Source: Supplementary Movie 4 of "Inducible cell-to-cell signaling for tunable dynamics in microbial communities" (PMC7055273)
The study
The authors build a quorum-sensing circuit in E. coli (MG1655) whose signal molecule is made only from an added plant compound, p-coumaric acid (the inducer). They couple it to a lysis gene and study populations in microfluidic traps.

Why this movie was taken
It tests two strains grown together, seeded at 1:1. The iSLC strain (GFP, green) has the inducible quorum-sensing circuit driving lysis; the SLC strain (CFP, shown blue) has a lysis circuit based on the Lux quorum-sensing system, which does not need the inducer. The paper uses fluorescence as a proxy for each strain's population density. Fluorescence is overlaid on phase contrast, 10x. Four stacked panels, labelled 0, 15, 110 and 330 nM p-coumaric acid, each show two rows of seven traps (each trap about 100 x 80 x 1.2 µm) from one gradient device. Images every 6 min; printed clock 0 to 2694 min. No scale bar.

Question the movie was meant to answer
How do the abundance and behaviour of each strain change over time in the traps, and does this depend on inducer concentration?

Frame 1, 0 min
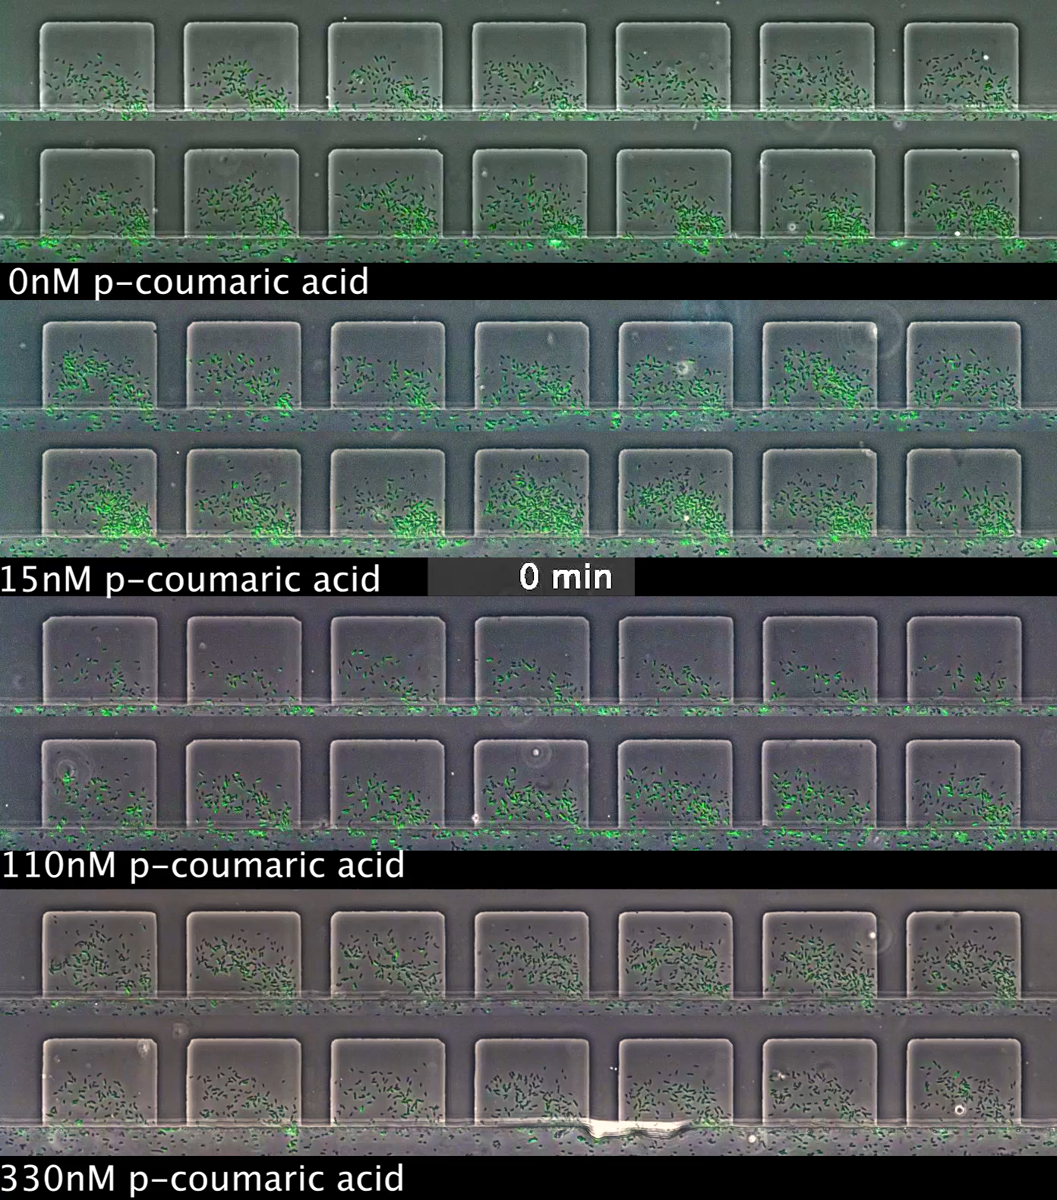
Two E. coli strains share each shallow trap, and both can kill themselves when crowded. In the SLC strain, the Lux system makes a diffusible acyl-homoserine lactone. Once enough cells have accumulated, the signal passes a threshold, switches on the lysis gene and bursts most of the population; the survivors regrow, which in other work gives repeated cycles of growth and lysis. The iSLC strain follows the same logic but can build its signal only from p-coumaric acid, so the inducer should decide whether it limits its own numbers. The traps open onto a channel that supplies medium and carries away overflow cells, debris and signal. The experiment asks whether inducer concentration shifts the balance between an SLC that should always police itself and an iSLC that may or may not.

For now the populations are founders, well below crowding: individual rods are scattered mainly in the half of each trap nearest the channel, with the deep end almost empty. GFP already marks many iSLC cells at all four concentrations, whereas CFP-bearing SLC cells cannot be picked out, so dark rods may be SLC or dim iSLC. Seeding is uneven, sparsest in one 110 nM row, which could shift the timing of first lysis. No collective lysis is evident.

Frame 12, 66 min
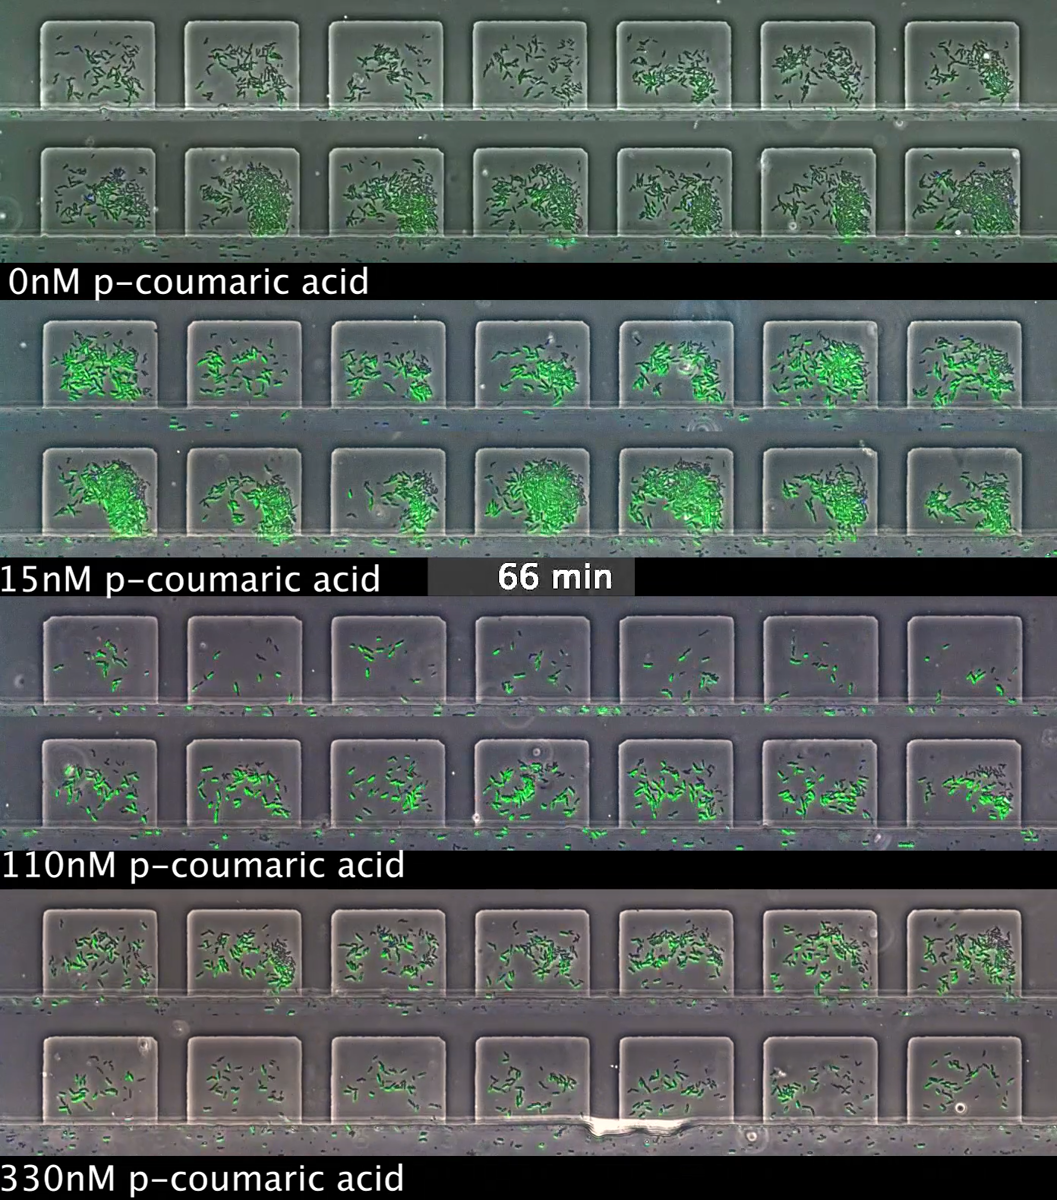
Both strains are leaving lag and starting to grow, after an early washout. Within about the first 6–12 min, flow cleared many loosely held cells from the channel and trap mouths, most visibly in the sparse 110 nM row. The rods that stayed then lengthened and thickened, as E. coli does in fresh medium, and divisions are probably turning neighbours into the tight clusters now filling parts of the denser 0 and 15 nM traps. No trap shows sudden clearing, so neither strain has reached its lysis threshold.

GFP now diverges: iSLC cells brighten at 15, 110 and 330 nM, but stay dim at 0 nM even in packed clusters. If GFP is tied to the quorum circuit, inducer-fed signal synthesis may be raising it, while at 0 nM growth dilutes inherited protein. The response is not graded, since 15 nM is brightest, perhaps from denser seeding or panel scaling. Brightness therefore cannot yet stand for iSLC numbers alone. CFP appears only as a few specks, so SLC remains largely uncounted.

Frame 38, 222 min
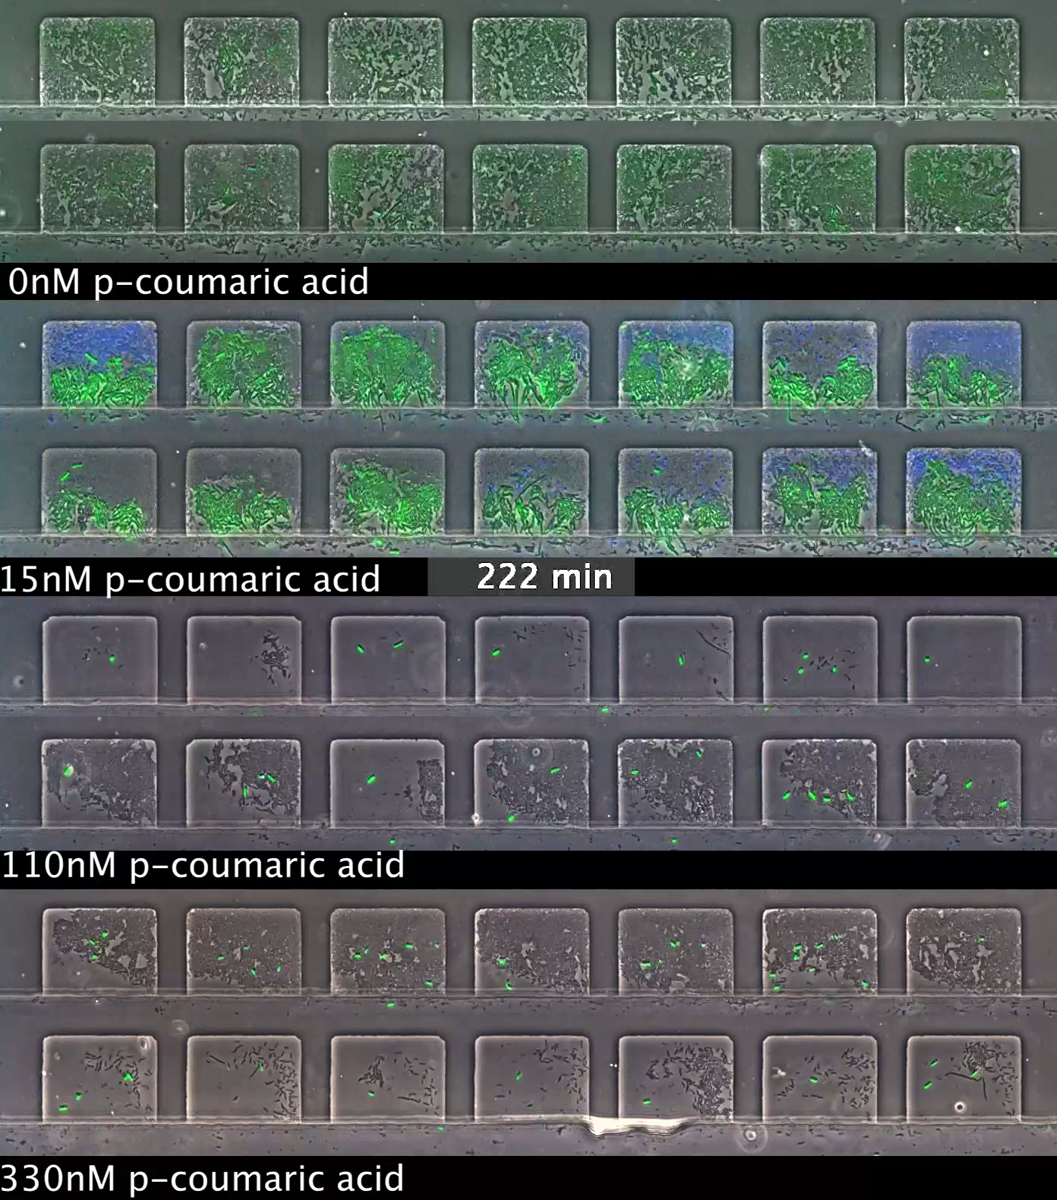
The inducer has now split the communities. At 110 and 330 nM, iSLC appears to have lysed well below crowding: GFP-positive area falls by roughly 60–80% between about 72 and 144 min, leaving isolated bright cells that barely multiply, while dark neighbours, probably SLC, grow into colonies. Washout alone would not be so selective. Inducer-fed signal probably crossed threshold at low density, so my earlier note was wrong to treat crowding as needed for iSLC.

At 15 nM, iSLC persists as bright, often elongated cells, possibly because weak lysis-protein expression impairs wall synthesis and division. Dark cells fill the deep ends, then switch on CFP in many traps from about 198 min. This suggests that Lux signal builds up where flow removes it least, and that CFP reports quorum activation as well as numbers. The two earliest traps have already lost most of their CFP, consistent with lysis.

At 0 nM, the traps fill by 144 min, then open into gaps. CFP flashes briefly in the deep corners of two lower-row traps, around 162 and 180 min, so some SLC fired there. Gaps in the other traps have no visible CFP. In the study's iSLC-only movie, uninduced traps also loosen slightly at this age, so SLC lysis is not established as their cause.

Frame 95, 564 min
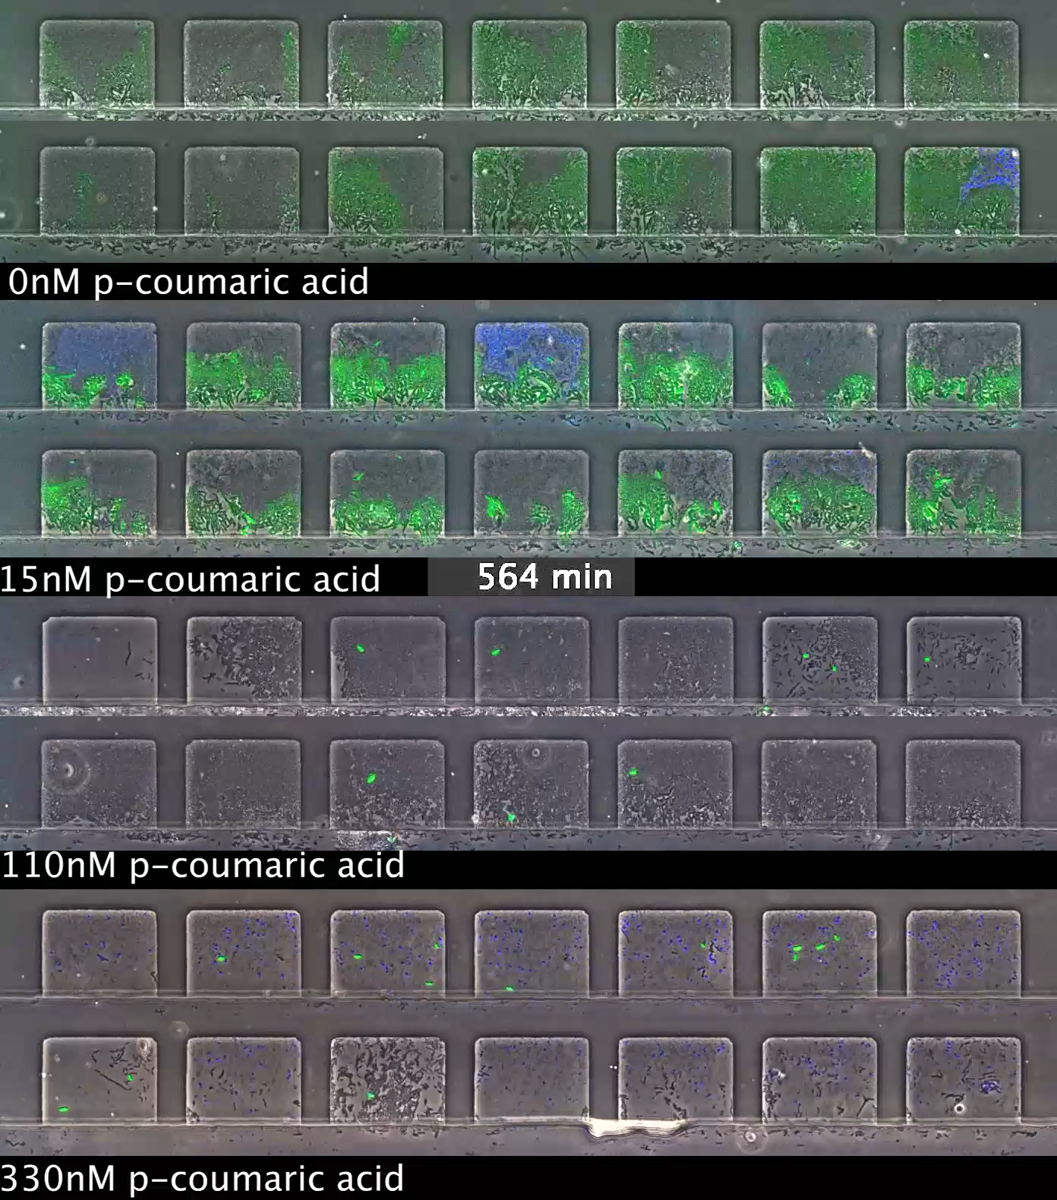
SLC is now cycling, and at 330 nM it has just fired across a whole row. All seven upper traps and one lower trap turn CFP-positive between 516 and 522 min, the channel beside the upper row follows by 528 min, and by 564 min only scattered CFP-positive cells or remnants are left. Activation this simultaneous suggests signal shared along the row, though similar growth histories could also align traps. At 110 nM a single upper trap fires, around 396 min. The few GFP-bright rods at both concentrations stay in place without multiplying and dwindle; they are probably arrested or dead.

At 15 nM, the deep-end SLC cells lysed soon after CFP came on, leaving CFP-positive specks by 276 min. iSLC then spread into the vacated space until about 396 min, before drawing back toward the channel as dark cells filled the deep ends. SLC may have displaced it, but in the study's iSLC-only movie the GFP-bright zone retreats to the mouths in the same way. CFP returned in two lower traps at 498–516 min and in two upper ones by 564 min, so the traps are drifting out of step.

At 0 nM, gaps closed and GFP-poor areas expanded in several traps, probably SLC displacing iSLC. One corner that flashed CFP early fires again, about 390 min later.

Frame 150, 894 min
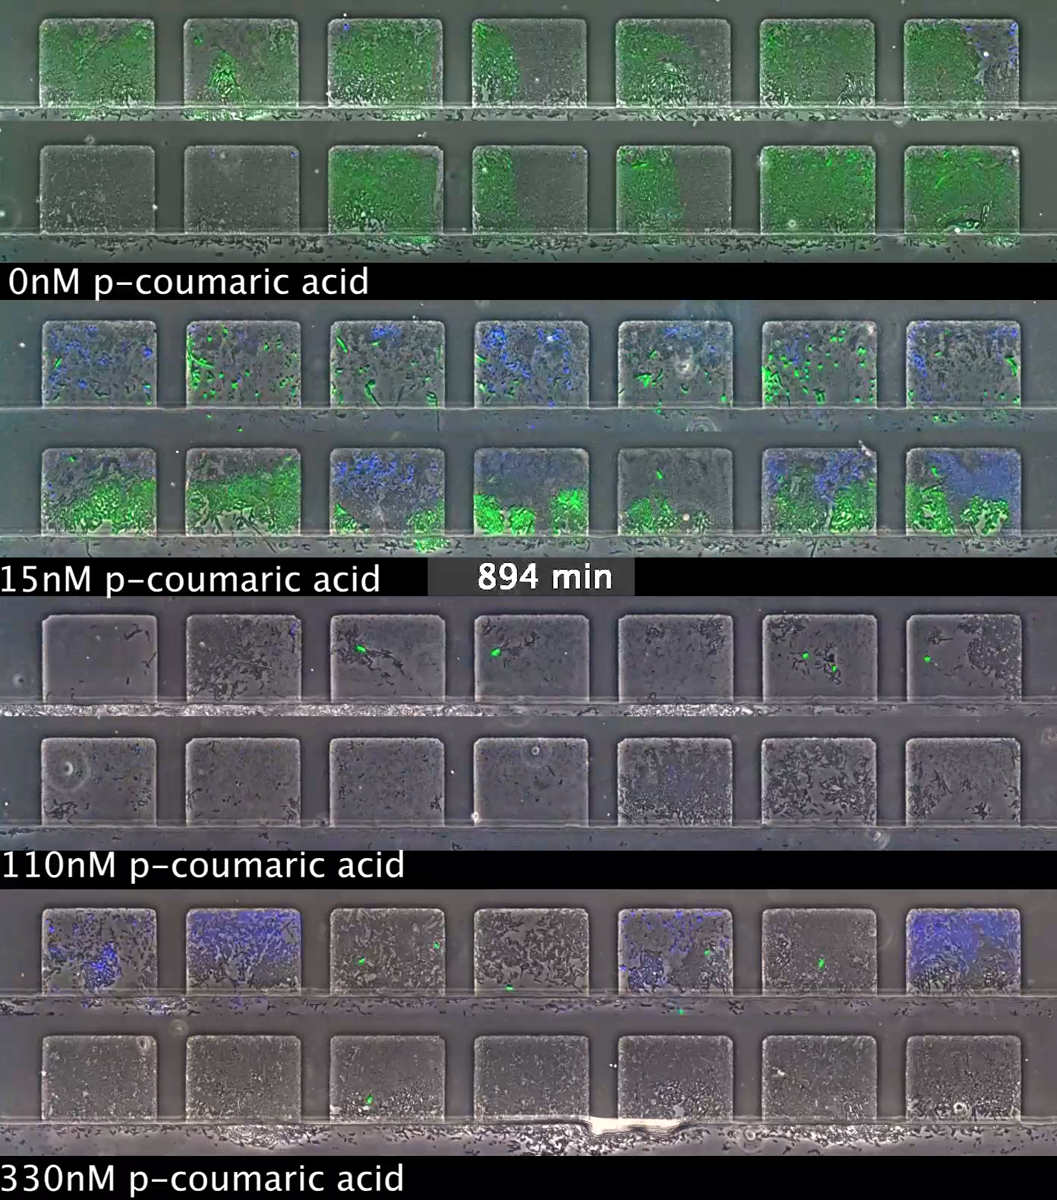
SLC has gone through another lysis cycle at every concentration, but its effect on iSLC depends on the inducer. At 15 nM, a wave of CFP gave way to clearing by 672 min, and iSLC spread into the freed space by 732 min. iSLC then declined, patchily at first. By 894 min most upper-row traps hold only scattered long or swollen GFP-bright cells, with CFP back on around them. Since iSLC shrank after its peak and before CFP returned, it probably triggered its own lysis, although washout could contribute.

At 0 nM, SLC fired in one or two traps at a time, and iSLC refilled several of them. Other dense GFP-poor zones persisted without visible CFP or clearing. My assignment of these to SLC now looks less secure: they may be lysis-defective SLC or iSLC that lost GFP.

At 110 nM, SLC fires almost together in the upper row: six traps switch on CFP between about 582 and 606 min along with the packed channel, which then clears. The lower row fires later and trap by trap, from 642 to 762 min. At 330 nM, SLC regrew and switched CFP on again in four upper traps between 870 and 894 min, about 350–370 min after the row-wide round. The few GFP-bright rods still founded no colonies.

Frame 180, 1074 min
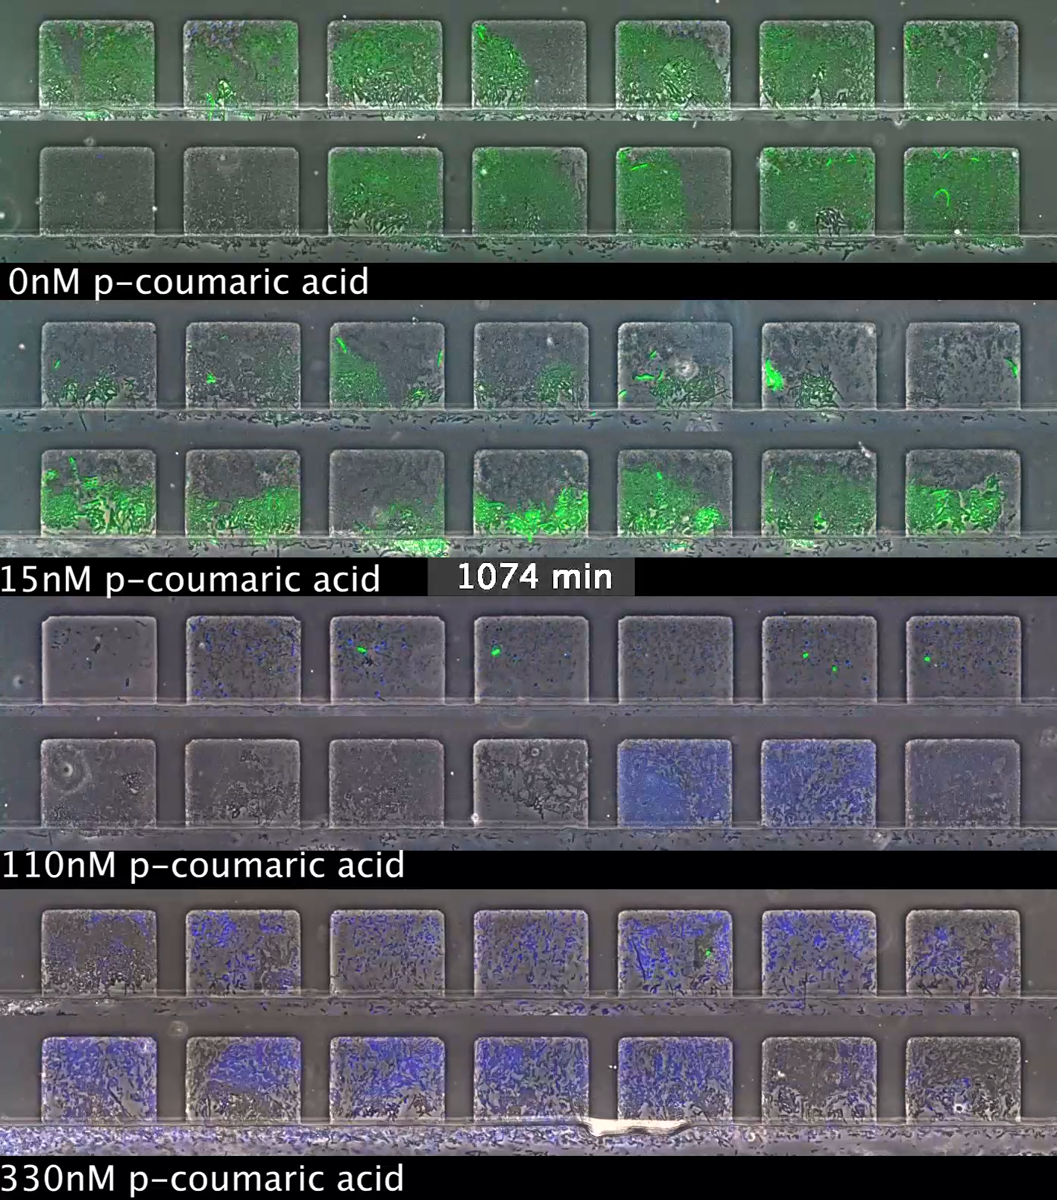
SLC populations at high inducer again fire by the row. At 110 nM, CFP rises by 954 min across most of the upper row, even in sparse traps, and in the packed channel below. By 984 min the channel has largely emptied, and trap cells dwindle to CFP-positive specks. Signal from the channel population probably carried neighbouring traps over threshold, so local density alone does not set lysis timing. At 330 nM, both rows switch on CFP between 1062 and 1074 min. They include upper traps that had fired less than 200 min before and others silent for about 550 min, so shared signal fits better than matched growth. Openings suggest lysis is already under way.

At 15 nM, CFP fades by about 984 min. Surviving iSLC regrow near the trap mouths while dark cells, probably SLC, refill the deep ends, so iSLC's earlier decline was reversible.

At 0 nM, one GFP-poor zone fired at about 918 min and patches in two upper traps at 960–978 min, confirming SLC there; iSLC later filled most of the first zone. Two fully GFP-poor traps still neither fire nor clear, strengthening the case for non-lysing cells.

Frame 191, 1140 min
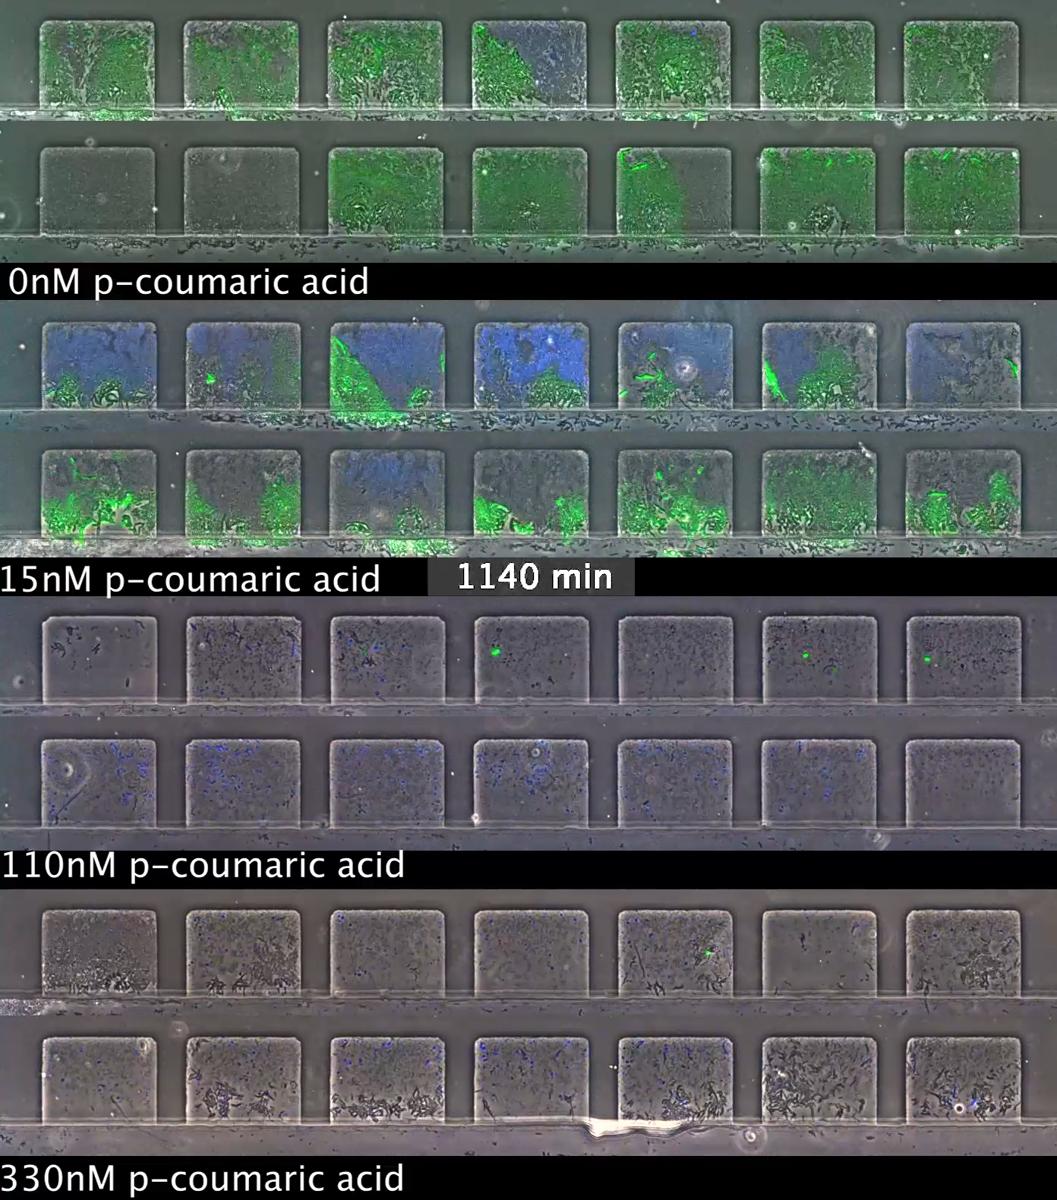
SLC is running the same trigger-and-burst sequence at different phases in each community. At 330 nM, the collective lysis finishes almost at once: CFP-bright populations collapse to specks by 1086 min, and survivors then rebuild dark clusters, mainly near several trap mouths. At 110 nM, the lower row fires well after the upper row. CFP is on in two traps at 1074 min, reaches most others by 1086 min and gives way to remnants by about 1116 min. Firing so nearly together suggests signal shared along the channel, though similar growth histories could also align traps.

At 15 nM, dark cells turn CFP-positive across nearly the whole upper row between 1128 and 1140 min, confirming them as SLC; display thresholding may exaggerate the abruptness. Beside them, iSLC expands to a sharp border in one trap. In several lower traps, advancing dark cells split the iSLC, probably by growth displacement.

At 0 nM, one GFP-poor wedge also fires, identifying SLC there; the two fully GFP-poor traps remain inactive.

